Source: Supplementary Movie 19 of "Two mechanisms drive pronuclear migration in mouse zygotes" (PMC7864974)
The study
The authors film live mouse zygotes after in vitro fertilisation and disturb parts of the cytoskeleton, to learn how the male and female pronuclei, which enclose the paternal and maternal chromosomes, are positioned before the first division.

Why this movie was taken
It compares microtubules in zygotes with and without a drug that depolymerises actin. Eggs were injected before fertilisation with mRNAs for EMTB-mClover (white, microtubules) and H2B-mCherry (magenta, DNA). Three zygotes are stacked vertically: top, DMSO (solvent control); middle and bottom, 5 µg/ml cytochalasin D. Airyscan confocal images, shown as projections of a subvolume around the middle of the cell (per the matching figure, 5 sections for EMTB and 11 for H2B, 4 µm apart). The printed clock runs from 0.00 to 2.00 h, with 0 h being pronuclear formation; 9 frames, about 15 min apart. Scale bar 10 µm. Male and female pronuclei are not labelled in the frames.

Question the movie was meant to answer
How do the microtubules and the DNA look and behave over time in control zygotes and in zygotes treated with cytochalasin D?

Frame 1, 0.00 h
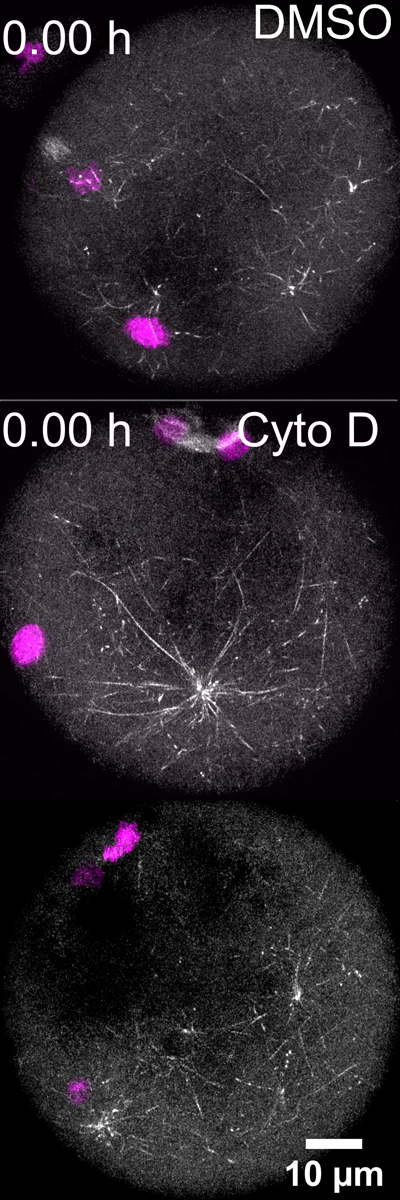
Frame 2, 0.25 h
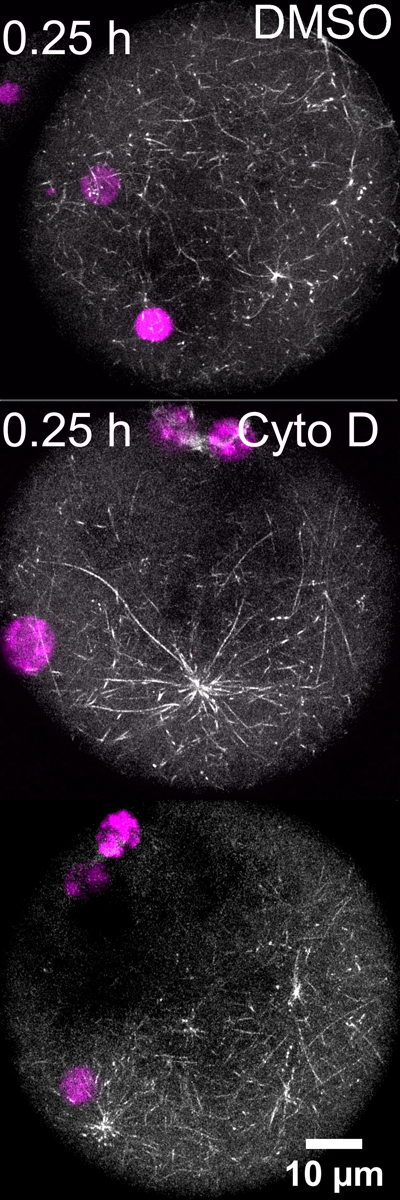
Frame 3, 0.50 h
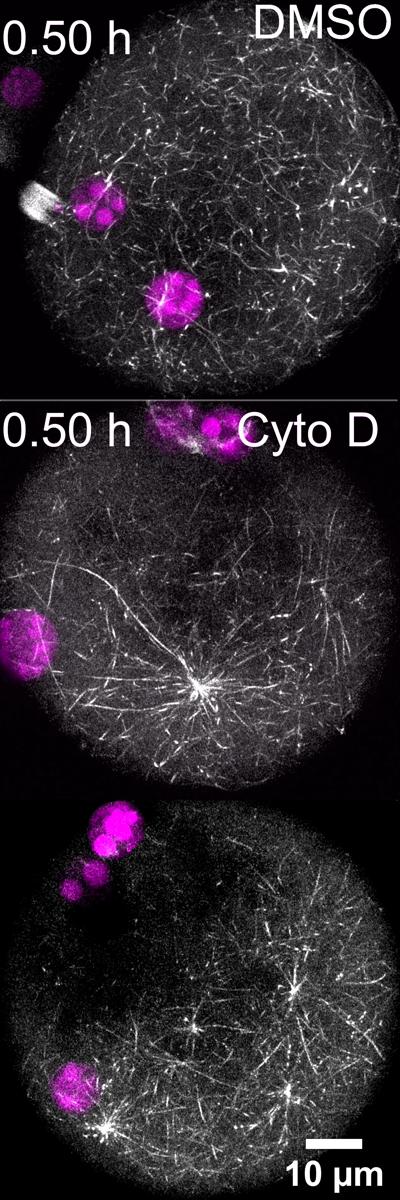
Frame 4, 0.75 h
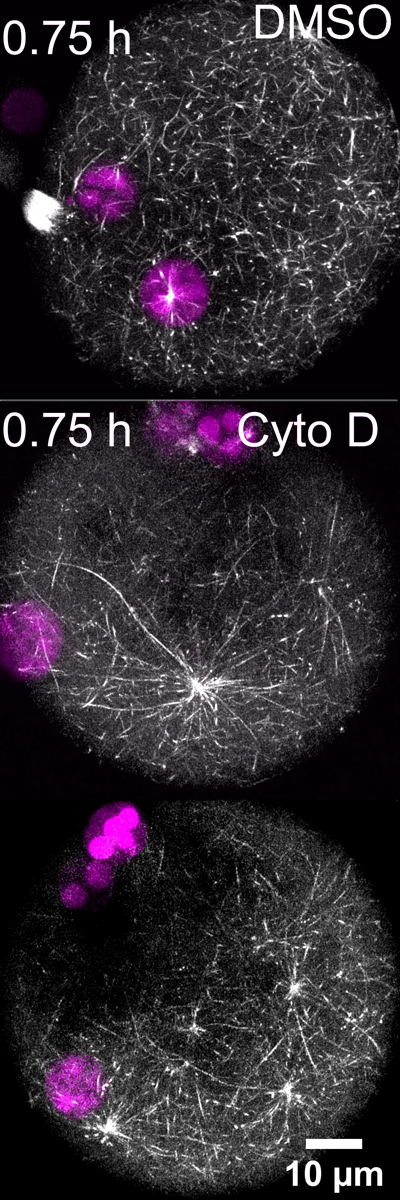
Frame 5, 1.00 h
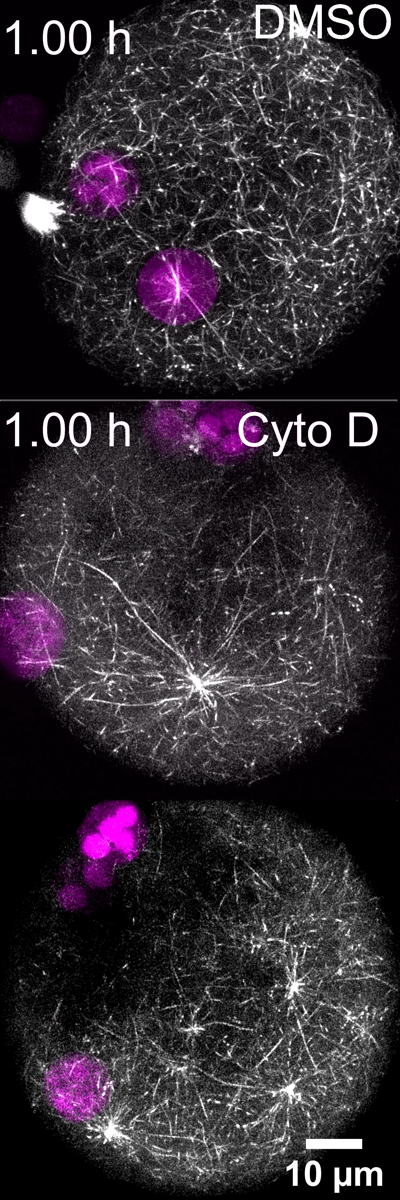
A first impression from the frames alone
Microtubule architecture is nearly frozen without actin, while the control mesh is reshuffled every 15 min. Seen: the middle zygote's large aster stays in place for 2 h and its long curved bundle keeps its shape over many frames; the bottom zygote's foci also hold position. The control mesh is hardly recognisable from one frame to the next. Fine microtubules still change and accumulate in the drug, so polymerisation continues. Inference: actin-driven cytoplasmic stirring may normally disperse organising centres and arrays. Individual microtubules should turn over within minutes, so a persistent bundle implies stabilised filaments or templated regrowth along the same track.

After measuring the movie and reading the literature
Without actin, zygote microtubules stay in place
In one control mouse zygote the microtubule mesh is unrecognisable after 15 minutes, while in two zygotes treated with an actin-depolymerising drug the same arrays and organising centres stay in place for an hour or more; the source paper itself reports and plots this.

What is missing comes first: nothing available here measures cytoplasmic flow alongside microtubules, or separates cytoplasmic from cortical actin, so the cause is untested. What is seen is solid and already published.

In 1 of 1 DMSO zygote the mesh predicts almost nothing of itself 15 minutes later (fine r 0.04-0.11). In 2 of 2 cytochalasin D zygotes it does: 0.41-0.59 in the middle cell and, after a weak first pair (0.15), 0.32-0.52 in the bottom cell. Matching small windows gives 0.27 for the control, at its null of 0.25, against 0.61 and 0.53. Rotation does not rescue the control. Nor is it just that treated cells have big asters: far from any focus the values are 0.28 against 0.60 and 0.51, the gap remains at matched filament contrast, and aster arms alone score 0.18 against 0.53-0.69.

'Nearly frozen' needs limits. At 2 h the fine pattern is lost in the drug too (0.04-0.06). The long bundle, one in one cell, flexes and frays by 1.75-2 h, and a new arc forms. Filament contrast keeps rising. The layout persists for about an hour and foci for 2 h, moving 1.5-3.1 µm.

Three of three other whole-cell control movies (14, 16, 18) are near null at 15 minutes, with 16 and 18 above null at 3-5 minutes, so the measure can see persistence. No other movie shows microtubules in the drug.

Several results go against the first reader's interpretation. Control asters, including one in this DMSO cell, persist while their arms rearrange, so stirring does not generally disperse organising centres. Arms in Movie 18 are moderately persistent (0.36). A dynein-inhibited zygote is also more persistent than its control (0.43 vs null 0.27), so actin is not the only driver.

Loss of actin-dependent forces on microtubules is likely (80%). Flow is plausible, since Chaigne et al. recorded beads at 18 µm/min in zygotes; the authors instead favour pushing against the cortex. Stabilised or templated filaments remain unproven.

The source paper states that the network was static in 7/7 treated zygotes, citing this movie. Fig. 8h overlays three time points of these same DMSO and middle zygotes, and Fig. 8i tracks aMTOCs. Supplementary Fig. 9 was not available. What I add is a number and controls for geometry; novelty and interest are low.

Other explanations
1) Lost cortical pushing, the authors' view, about 35%. For: they film microtubules bending or being pushed inward at the cortex, and aMTOCs fail to centre in the drug. Against: does not readily explain scrambling of short filaments in the cell centre. Not separable from flow here.
2) Intrinsic stabilisation of microtubules in the drug, about 12%. For: one bundle visible for 2 h. Against: fine r falls to 0.04-0.06 at 2 h, fraying, new arc. Single filaments cannot be followed at 15-min sampling.
3) Network geometry (big asters, sparser network), about 5%. Tested: the gap remains far from foci, at matched filament contrast, and for aster arms. Movie 18 arms, a partial counterexample, reach 0.36 at 15 min, still below the treated 0.53-0.69; Movie 16 arms 0.19.
4) Drift, rotation, focus or repeated frames, about 3%. Frames are not duplicated (differences 16-23 grey levels); shift and rotation do not rescue DMSO. Out-of-plane rotation of this control is not excluded, but three other controls agree.
EMTB stabilisation would act in both conditions, so it does not explain the difference.

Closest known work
PMC7864974 (source, opened): same zygotes, same claim, 7/7, overlay and aMTOC tracks. What is left as new: only the correlation numbers and geometry controls, plus a different emphasis on cause. PMC4725770 (Chaigne 2016, opened in passages): cytochalasin D abolishes pronuclear migration and Myosin-Vb tail abolishes flow in mouse zygotes; supplies the stirring idea but no interphase microtubule persistence in the passages read. PMC7759381 (Xenopus extract, co-movement of microtubules and F-actin) and PMC5688094 (Drosophila oocyte actin and microtubule advection): search openings only, not opened.

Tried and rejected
Drift, local translation and ±30-degree rotation as rescue of the control: all near null. Duplicate frames: none. Positive control for the measure: control Movies 18 and 16 are above null at 3-5 min (0.46 vs 0.33; 0.33 vs 0.27). Aster presence, distance from foci and filament contrast as sole cause: rejected. 'Organising centres disperse in controls' as a rule: rejected, since 3 control asters persist for 30-90 min, moving 0.9-1.6 µm per 15 min against 0.2-0.6 in the drug (not drift-corrected).

